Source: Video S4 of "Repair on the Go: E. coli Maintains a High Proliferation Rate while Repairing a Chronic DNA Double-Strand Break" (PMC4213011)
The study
The authors put a 246 bp interrupted palindrome (PAL) in the lacZ gene of the E. coli chromosome. When the DNA is replicated, the palindrome can fold into a hairpin, which the SbcCD nuclease cuts, making a double-strand break on one of the two sister chromosomes. They ask how a break at every replication cycle affects the SOS response, growth, cell length and division.

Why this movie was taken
It is one of four time-lapse movies, one for each combination of with or without PAL and with or without SbcCD. The cells here have neither (PAL− SbcCD−), so it is a control without the engineered break. The caption does not say how SbcCD was removed; it is probably the sbcDC deletion used elsewhere in the paper. Single panel, greyscale transmitted-light view with dark cells on a grey background; no fluorescent marker is mentioned. 226 frames; frame interval, total time and scale are not given in the main text, and no clock or scale bar is visible in the frames supplied.

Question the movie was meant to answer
How do cells without the engineered break grow, change in length and divide over time, for comparison with the other three strains?

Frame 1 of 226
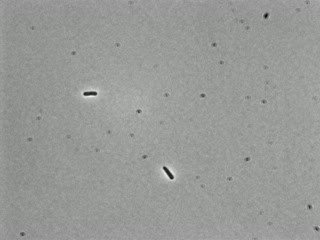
Two founder *E. coli* cells, far enough apart to start separate microcolonies, are each at some point in an ordinary growth-and-division cycle. From other work, such a rod lengthens by inserting new peptidoglycan along its side wall, guided by MreB, while keeping its width nearly constant. It copies and segregates its chromosome, then FtsZ assembles a ring at midcell and the division machinery builds two new poles. DNA damage can interrupt this: RecA on single-stranded DNA triggers LexA self-cleavage, the SOS genes switch on, and SulA blocks FtsZ, so cells keep elongating without dividing.

These cells have neither the palindrome that folds into a hairpin nor the SbcCD nuclease that would cut it, so the engineered break cannot form. Their growth and division set the baseline for the other three strains, apart from any effect of lacking SbcCD itself.

Both cells are short, smooth rods about three to four times longer than wide, dark against the medium because of their dense cytoplasm. Neither is filamentous, so nothing suggests a prolonged division block. The slight waist and bend in one cell could be early constriction, but a single frame cannot settle this, nor show growth rate or SOS state.

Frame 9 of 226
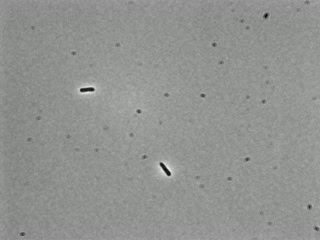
Both founders are growing slowly within a single division cycle. Neither has divided, but each has lengthened by about 5 to 7% in eight frames, step after step, so wall synthesis is under way from the start. Their width stays the same, as expected if new peptidoglycan goes into the side wall rather than the poles, though so small a change cannot show where wall is being added. At this pace a doubling would take roughly 90 frames. The cells may still be adjusting to the medium, or this may be their usual rate; without a frame interval it cannot be converted to minutes.

The faint waist and bend in the more horizontal cell persist without clearly deepening, so an early septum remains possible but unproven. Both cells shift together by nearly the same amount, which points to drift of the sample rather than swimming. Nothing yet suggests a division block, but the interval is too short to exclude one.

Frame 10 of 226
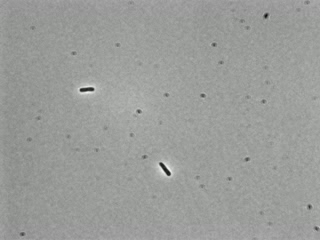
Neither founder visibly grew or divided over this single frame step. Both remain undivided rods with the same length and width within measurement error, so one frame is only a small fraction of a generation for these cells. Wall synthesis and chromosome replication may well be continuing underneath, but the elongation they would produce in one step is too small to resolve here.

The more horizontal cell keeps its shallow waist and slight bend, with no measurable deepening. Its middle looks marginally paler, but a small focus change could do that, so it is not evidence of a septum or of separated nucleoids. The lack of change therefore says nothing for or against a division block; that needs comparison over many more frames.

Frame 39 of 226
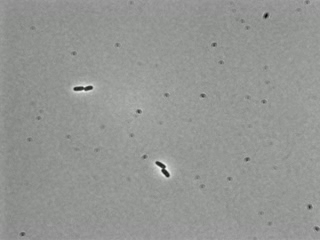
Both founders have now built a septum near midcell and split, or nearly split, into two daughters, so neither was under a lasting division block. Each kept elongating at nearly constant width, by about a third in all, while its waist became distinct and then deepened to a cleft. From other work, this is FtsZ directing FtsI and FtsW to build septal wall, which amidases then cleave to free two new poles.

The more diagonal cell, which had no obvious waist earlier, finished at least as early as the other. Its daughters abruptly swung out of line at the end, probably as the last wall link gave way under turgor and their growth pushed against the surroundings. The other pair is only slightly kinked and may still be joined. Its early waist could have been the start of this septum, but did not predict earlier division.

Division at short length argues against strong SulA inhibition, though SOS itself is not measured.

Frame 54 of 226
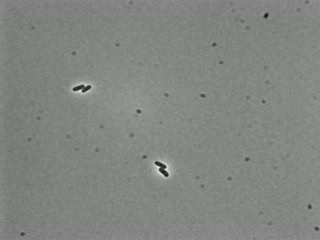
The horizontal pair now separates, and all four daughters continue into their next growth cycle. Just after the previous frame its smaller daughter swings abruptly out of line, as in the diagonal pair earlier, so this pair was probably still joined by a last bridge of wall that amidases then cut.

After that quick release, both pairs change slowly. Each daughter lengthens by roughly 10 to 20% at about constant width, yet the pairs span no more distance end to end because the new poles slide past each other and the sisters begin to lie side by side. Two rods growing end to end against friction are unstable and tend to buckle once unlinked; attraction between cell surfaces may also help, but the movie cannot separate these causes.

All four keep growing and none has a clear new waist, as expected this early in a cycle. Both founders therefore left two growing daughters, although a second division is still needed to show sustained cycling.

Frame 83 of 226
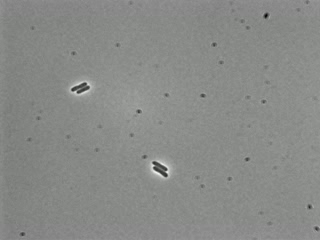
All four daughters are well into their second cycle, each lengthening by roughly 40% at nearly constant width with no pause, consistent with continued side-wall synthesis. None has divided yet, which is expected: each is still shorter than its founder was at division, so this is normal elongation and not a sign of SulA-type inhibition. In the horizontal pair, the smaller sister grows alongside the larger one and stays about 15% shorter, a difference it inherited at division.

Growth also finishes the rearrangement that began after separation. The sisters slide steadily past one another until they lie almost parallel with most of their flanks overlapping, so cell mass rises while each pair's overall span barely changes. Their continued close contact suggests adhesion or confinement by the surroundings, which the movie cannot separate. In other work, sister *E. coli* slide side by side like this on agar in over 90% of first divisions but rarely on a hyaluronic-acid gel, so contact with the substrate matters (PMC2818839).

The longer horizontal-pair cell and the lower diagonal-pair cell now show faint midcell narrowing. This could be early FtsZ-driven constriction, but it must deepen to count as a septum.

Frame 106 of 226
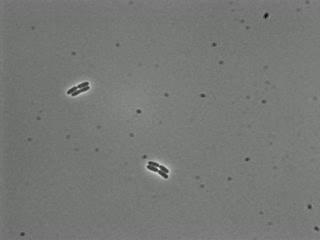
Three of the four second-generation cells now complete, or nearly complete, a second division, so these cells sustain cycling. The narrowings suspected in the longer horizontal-pair cell and the lower diagonal-pair cell proved to be real septa, deepening steadily into clefts. The upper diagonal-pair cell, which had shown no clear waist, constricts at least as early as the lower one. Clefts recur about 60 to 70 frames after the founders' division, a rough generation time. Whether the last wall links are cut cannot be resolved here.

The smaller horizontal-pair sister lags, with only a shallow midcell waist. It grew by about a third, much like the others, so its delay probably reflects its shorter birth length: it is still shorter than the others were when they constricted.

Each pair now spans more distance because the aligned sisters elongate in parallel. The new daughters kink only slightly, without the earlier abrupt swing, probably because neighbours flank them or links remain. Regular midcell division at short length argues against sustained SulA inhibition.

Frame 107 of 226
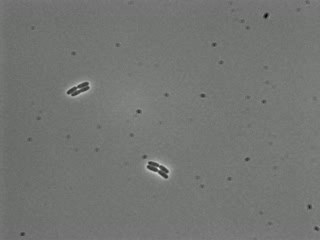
No cell visibly advances its growth or division over this single step, about one-sixtieth of the rough generation time. Steady side-wall synthesis would lengthen each cell by only about 1% in that time, too little to measure here, so the lack of change is not a sign of a pause.

The three clefted cells keep their deep midcell clefts, and their daughters stay only slightly kinked, with no abrupt swing like those seen after the first division. The last wall links may therefore still await amidase cutting, or they may already be cut, with the flanking neighbours holding the daughters in line; this step cannot separate the two. The smaller horizontal-pair sister still has only a shallow waist with no measurable deepening, so its septum remains behind the others. One frame is too short to tell slow constriction from a stalled one.

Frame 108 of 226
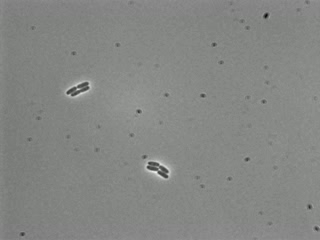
The diagonal pair's descendants now appear to separate. In a single step, the two daughters at one end of this four-cell cluster rotate together by roughly 10°, sharpening the kink at both clefts, and in the lower cell the new poles slip slightly sideways past each other. Growth over one frame is too small to do this, so stored strain was probably released when a last wall link broke, as after the first division. This weakens the idea that neighbours alone held the daughters in line and favours links lasting until now in at least one cell.

The two daughters turn as a unit, so one broken link could have moved both, through adhesion or simple pushing. Whether both septa were cut therefore remains unclear.

The horizontal pair's descendants barely move. The clefted longer cell stays nearly straight and its smaller sister's waist does not measurably deepen, so the release was local and not a shift of the whole sample.

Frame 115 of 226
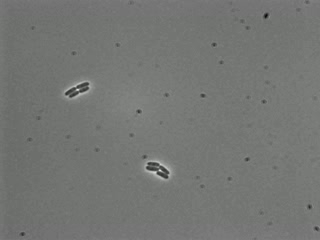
The lagging smaller sister of the horizontal pair now completes, or nearly completes, its own second division. Its shallow waist deepens steadily into a distinct midcell cleft, so its septum was slow to start and not stalled. All four second-generation cells have therefore reached division, this one about 15 to 20 frames after its sister. It clefts at almost the same length as its sister did, so having been born about 13% shorter it simply needed longer to grow; that fits better than a damage-induced block. Its two halves stay nearly in line, so a last wall link may remain.

In the diagonal cluster, the earlier abrupt rotation gives way to slow sliding. The lower cell's new poles slip further past each other, and the two daughters at that end begin to splay slightly apart instead of turning as a unit. This supports complete separation of the lower cell; the upper cell's link stays uncertain.

Both clusters lengthen by several percent, about what steady growth predicts over this fraction of a generation, so division and elongation proceed together.

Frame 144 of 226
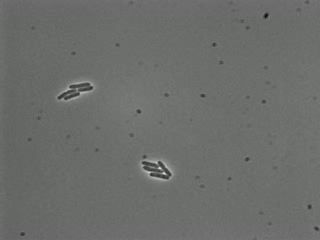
All eight third-generation cells are elongating. Each lengthens by roughly 40 to 55% at nearly constant width, somewhat more than the 40% that a 60-frame generation predicts, with no visible pause after division. None has finished dividing again. The lagging smaller sister's two daughters grow about as fast proportionally but stay the shortest in their cluster, so the inherited size difference persists.

All four second-generation divisions now look complete, because the new poles have slid past each other. This includes the diagonal cluster's upper cell, whose separation was uncertain. Its daughter at the splayed end turns more steeply, while the lower cell's daughter turns the opposite way and slides beneath its sister, opening a wedge. In the horizontal cluster, one daughter pair shears past the other. Growth pushing against neighbours probably drives both rearrangements, with adhesion helping to hold the clusters together.

The steep cell of the diagonal cluster and the bent tail cell of the horizontal cluster already show midcell waists, probably the start of the next constriction. Continued cycling without filamentation still argues against sustained SulA inhibition.

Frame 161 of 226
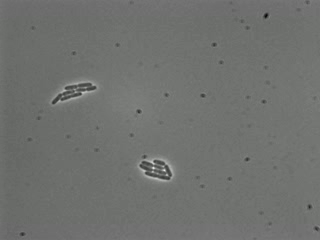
Most of the eight third-generation cells now divide. About six build deep midcell clefts, and several have visibly separated, so the faint narrowings seen earlier were mostly real septa. The bent tail cell of the horizontal cluster and the steep cell of the diagonal cluster go first. In the horizontal cluster the two longer cells split, as does one of the lagging sister's short daughters. The other short daughter keeps elongating with at most a shallow waist, and the diagonal cluster's outermost flank cell also trails. The lagging sister's daughters were born late, so their late septa need not mean a longer cycle; cousins born together also differ, so ordinary variation contributes.

These divisions come about 45 to 65 frames after the last round, on average a little sooner than the 60 to 70 frames before. That could reflect adaptation to the medium or imprecise timing.

The steeply splayed cell first kinks at midcell. Its inner daughter then swings roughly 35 to 40° into line with its neighbours while the other stays steep, and the wedge narrows. Septal release probably provides the hinge, while growth and contact, perhaps with adhesion, turn the daughter. Division at short length still argues against sustained SulA inhibition.

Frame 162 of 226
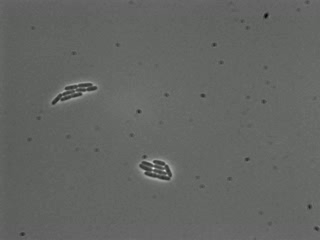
Little advances over this single step, about one-fiftieth of a generation. Side-wall synthesis should lengthen each cell by only 1 to 2%. The horizontal cluster's outermost daughter, at the end away from the splayed tail cell, shifts outward very slightly, which is about what growth along its row could produce but is close to the measurement limit.

The deep clefts persist in the dividing cells, and the recently reoriented daughters hold their positions. The steep cell at the diagonal cluster's end stays angled against its neighbours, with no new snap that would mark a last wall link breaking. The trailing cell on that cluster's outer flank and the lagging short cell in the horizontal cluster keep their midcell waists without convincing deepening. The movie therefore cannot yet tell slow constriction from a pause in either, and their delay is no evidence of a division block.

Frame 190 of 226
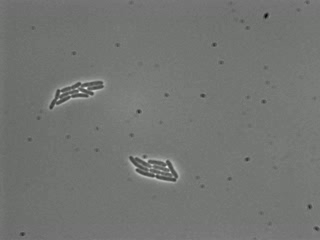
The two trailing cells now finish dividing early in this interval, so all eight third-generation cells have divided, giving about eight fourth-generation cells per cluster. The outer-flank cell of the diagonal cluster and the lagging short cell of the horizontal cluster both deepen their waists into clear separations, so they were constricting slowly and were not blocked.

The new cells then lengthen by roughly 50 to 70% at nearly constant width, more than the 50% that a 50-frame doubling predicts, so elongation is quicker than in the earlier cycles. Several of the longer cells in the horizontal cluster already show midcell narrowing, including one on its upper edge that bends at its waist. The steep tail cell has become clearly pinched and kinked, probably an early constriction of the next round.

In the horizontal cluster, one inner daughter turns steadily away from its sister's axis by about 20 to 25° over some twenty frames, opening gaps. So gradual a turn points to growing neighbours pushing a freed daughter and not to one sudden septal release. In the diagonal cluster, elongating cells at one end slide outward and bow, as expected when growth meets friction or adhesion. Nothing filaments, so this break-free control still shows no sign of a sustained division block.

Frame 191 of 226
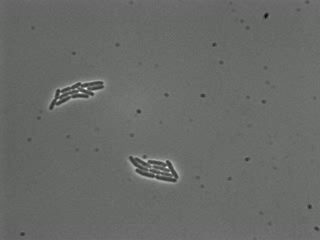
The fourth-generation cells advance very little over this single step, about one-fiftieth of a generation, as expected when side-wall synthesis adds only 1 to 2% to each cell. The likeliest change is in the horizontal cluster's pinched tail cell. Its midcell cleft looks more distinct and its outer half sits very slightly further out, as if the septum were nearly complete. A small contrast shift between the frames could exaggerate this, and neither half swings abruptly, so it is not proof that the last wall link has broken.

Its flank neighbour along the upper edge also keeps a deep midcell cleft, so the next round of constriction has begun in more than one cell. The diagonal cluster holds its arrangement, including the steep cell at its end. This brief stillness is no evidence of a division block.

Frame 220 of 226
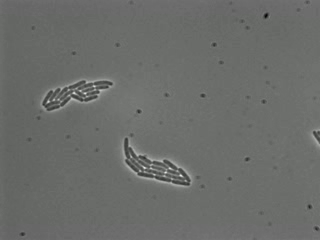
Nearly all the fourth-generation cells now divide, taking each cluster from about eight cells to roughly fifteen or sixteen. Most clefts form within the first twenty frames, about 35 to 55 frames after the last round, so the cycle has shortened again. In the horizontal cluster the two lowest cells, one toward the tail and one at the opposite end, are among the last to cleave. The outer daughter at the end away from the tail then kinks upward, by nearly 10° in a single step before drifting on slowly, as if a last wall link had given way.

The pinched tail cell was indeed finishing a septum: its halves fold into a V within about ten frames, and the outer daughter then leans in beside its neighbours. The diagonal cluster's steep cell also splits, and its daughters slide apart. At the opposite end, an outer daughter turns gradually by about 40°, bending slightly. That slow turn suggests continued growth against touching neighbours, after septal cleavage made a hinge, and not one sudden release.

Cells of a third microcolony also grow into view. No cell filaments, so division keeps pace with elongation in this break-free control.

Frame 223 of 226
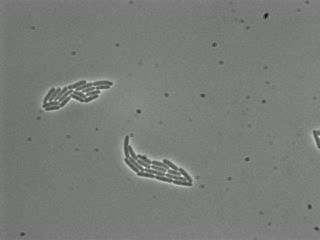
Growth is now mostly rearranging cells that have already divided. The three-step interval is only about one-sixteenth of a generation, in which side-wall synthesis should add roughly 4 to 5% to each cell. No new cleft is evident. In the diagonal cluster the curved outer cell extends a little further from its neighbours and the opposite end pushes slightly outward, about as expected.

In the horizontal cluster, the two lower cells at the tail end slip outward past the pole of the steep outermost cell, which shifts inward, mostly in one step. Growth over one frame is too small to do this directly, so a contact or adhesion probably gave way and released stored compression.

A cell of the third microcolony swings away from its neighbour over the last two steps, opening a wedge. A last septal link may have broken, but most of that colony is out of view. All cells fully in view remain short, with no filamentation.

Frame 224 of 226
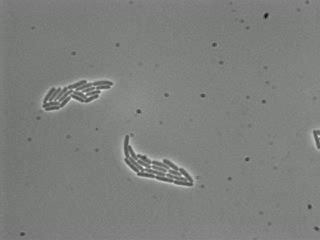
The diagonal cluster keeps expanding through ordinary elongation, with no new division evident. At about one-fiftieth of a generation per step, side-wall synthesis should add only 1 to 2% to each cell. Summed along rows of end-to-end cells, that is enough to explain what moves: the curved outer cell's free pole and the cells at the opposite end both edge outward very slightly, while the middle of the cluster holds its arrangement. Each cell pushes on the next, so displacement builds up toward the ends, although the shift is close to the measurement limit.

The horizontal cluster barely changes. The two lower cells that slipped past the steep outermost cell stay where they landed, so that release has settled and is not continuing. The third microcolony's wedge also persists, but too little of it is in view to tell whether its cells are still separating. All cells fully in view remain short, and this brief quiet is no evidence of a division block.

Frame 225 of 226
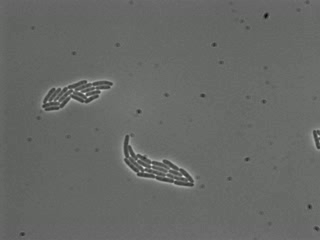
The cells keep elongating, but this step adds too little wall to change either main cluster much. At the recent pace, side-wall synthesis should lengthen each cell by only 1 to 2%. In the diagonal cluster, the lowest row's end cell edges very slightly outward, again consistent with small extensions adding up along a row, while the curved outer cell at the opposite end essentially holds its place. In the horizontal cluster, the two lower cells at the tail end stay beside the steep outermost cell, with at most a slight outward creep, so their earlier slip has not resumed.

No new cleft or abrupt swing is convincing. The whole field darkens in this frame, so slightly sharper gaps between cells are not evidence of septation. The third microcolony's visible cells shift a little against each other, but too little is in view to identify a division. Cells fully in view remain short, with no filamentation.

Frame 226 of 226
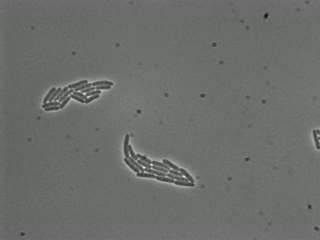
The cells show no new division in this last step, only growth near the limit of measurement. Both free ends of the diagonal cluster, the curved outer cell and the lowest row's end cell, edge outward very slightly, as expected if 1 to 2% side-wall extension per cell adds up along the rows. The horizontal cluster holds its arrangement apart from a similarly marginal outward creep, and the third microcolony's few visible cells stay in contact.

The curved cell is now the longest measured among the cells fully in view, at roughly six widths, without a convincing cleft. It is about as long as cells of the last round were when they constricted, so it is probably just late in its cycle, but the movie ends before its division can be seen.

Over the whole movie, each founder's lineage completed about four rounds of division, with intervals falling from about 60 to 75 frames to about 35 to 55, with modest staggering and no filaments. Division thus keeps pace with elongation without the engineered break, arguing against sustained SulA inhibition, although SOS expression itself was not measured.

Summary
*E. coli* rods lengthen at nearly constant width, build a septum at midcell and split into two cells that repeat the cycle. From other work, side-wall synthesis drives the lengthening and FtsZ organises the septum; neither is labelled here. Two founders lengthened by only about 6% through frame 10, showed clefts by about frames 31–34 and separated by 39–42. Their descendants formed clefts at about frames 94–111, 147–164 and 190–210. Followed along lineages, the interval between clefts fell from about 60–75 frames to 45–65 and then 35–55. Each lineage reached roughly 15–16 cells by frame 220, about four rounds, and elongation continued to frame 226 without convincing new clefts.

Daughters often stayed in line, then swung abruptly (frames 39, 40–42 and 108), probably as last wall links broke; other turns were gradual (162–184). Continued growth against neighbours slid sisters side by side (frame 83) and made elongated, bent clusters. A third microcolony entered late, mostly out of view. No fully visible cell became filamentous.

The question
The movie answers the question partly. Cells without the engineered break keep elongating and dividing near midcell, with modest staggering and no filaments: frames 39, 106–115, 161, 190 and 220 show successive divisions, and frame 226 shows the final population. Cell length cycles between birth and division, and cells of the last round were on average roughly 15–20% longer at constriction than the founders. This argues against sustained SulA inhibition, but SOS was not measured.

Absence of filaments is a coarse test. In later work with this break system, repair raised estimated birth length by about 18% through a delay that does not need SulA (SfiA), and the three break-free controls did not differ detectably in that analysis (PMC6959608). The useful baseline here is therefore cell length and cycle time. Growth rates in minutes and lengths in micrometres cannot be obtained without a clock or scale. Only two founders are followed, and this movie alone cannot show the effect of PAL or separate it from losing SbcCD; that needs the other three strains.

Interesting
1. Cycles shorten while cells lengthen (frames 1, 144, 226). These founders may be adapting to fresh medium, since faster-growing *E. coli* are usually larger. In the three companion movies, cell area doubles in about 50–58 frames over the first 45, against about 68 here, so these founders seem to have started slowly. Confidence is moderate: image contrast changes over time and the founders' cycle stage is unknown. Calibrated tracking of many lineages, with and without pre-adaptation to the medium, would test this.

2. The horizontal pair's shorter sister divided about 17 frames late (frames 94–111), yet at nearly the same length as the longer one. It therefore added more length, closer to the sizer-like control described for slowly growing *E. coli* (PMC11137094) than to a constant added length. One of its daughters also trailed (161–167), but mostly because it was born late: its cycle, about 50 frames, was no longer than its cousins'. I am confident of the delay, much less so of the rule from one pair. Plotting added length against birth length in many cells would test it.

3. Sisters slide into alignment, yet the clusters stay elongated and bent (frames 83, 226). In other work, sliding is common on agar and rare on hyaluronic-acid gel (PMC2818839), and adhesion is stronger at the old pole, with weaker adhesion giving more elongated colonies (PMC5856753). Adhesion to the surface, between cells, confinement or a mixture could act here. The pattern is clear, the cause uncertain. Varying the surrounding gel and comparing mutants lacking antigen 43 and other adhesins would separate these explanations.

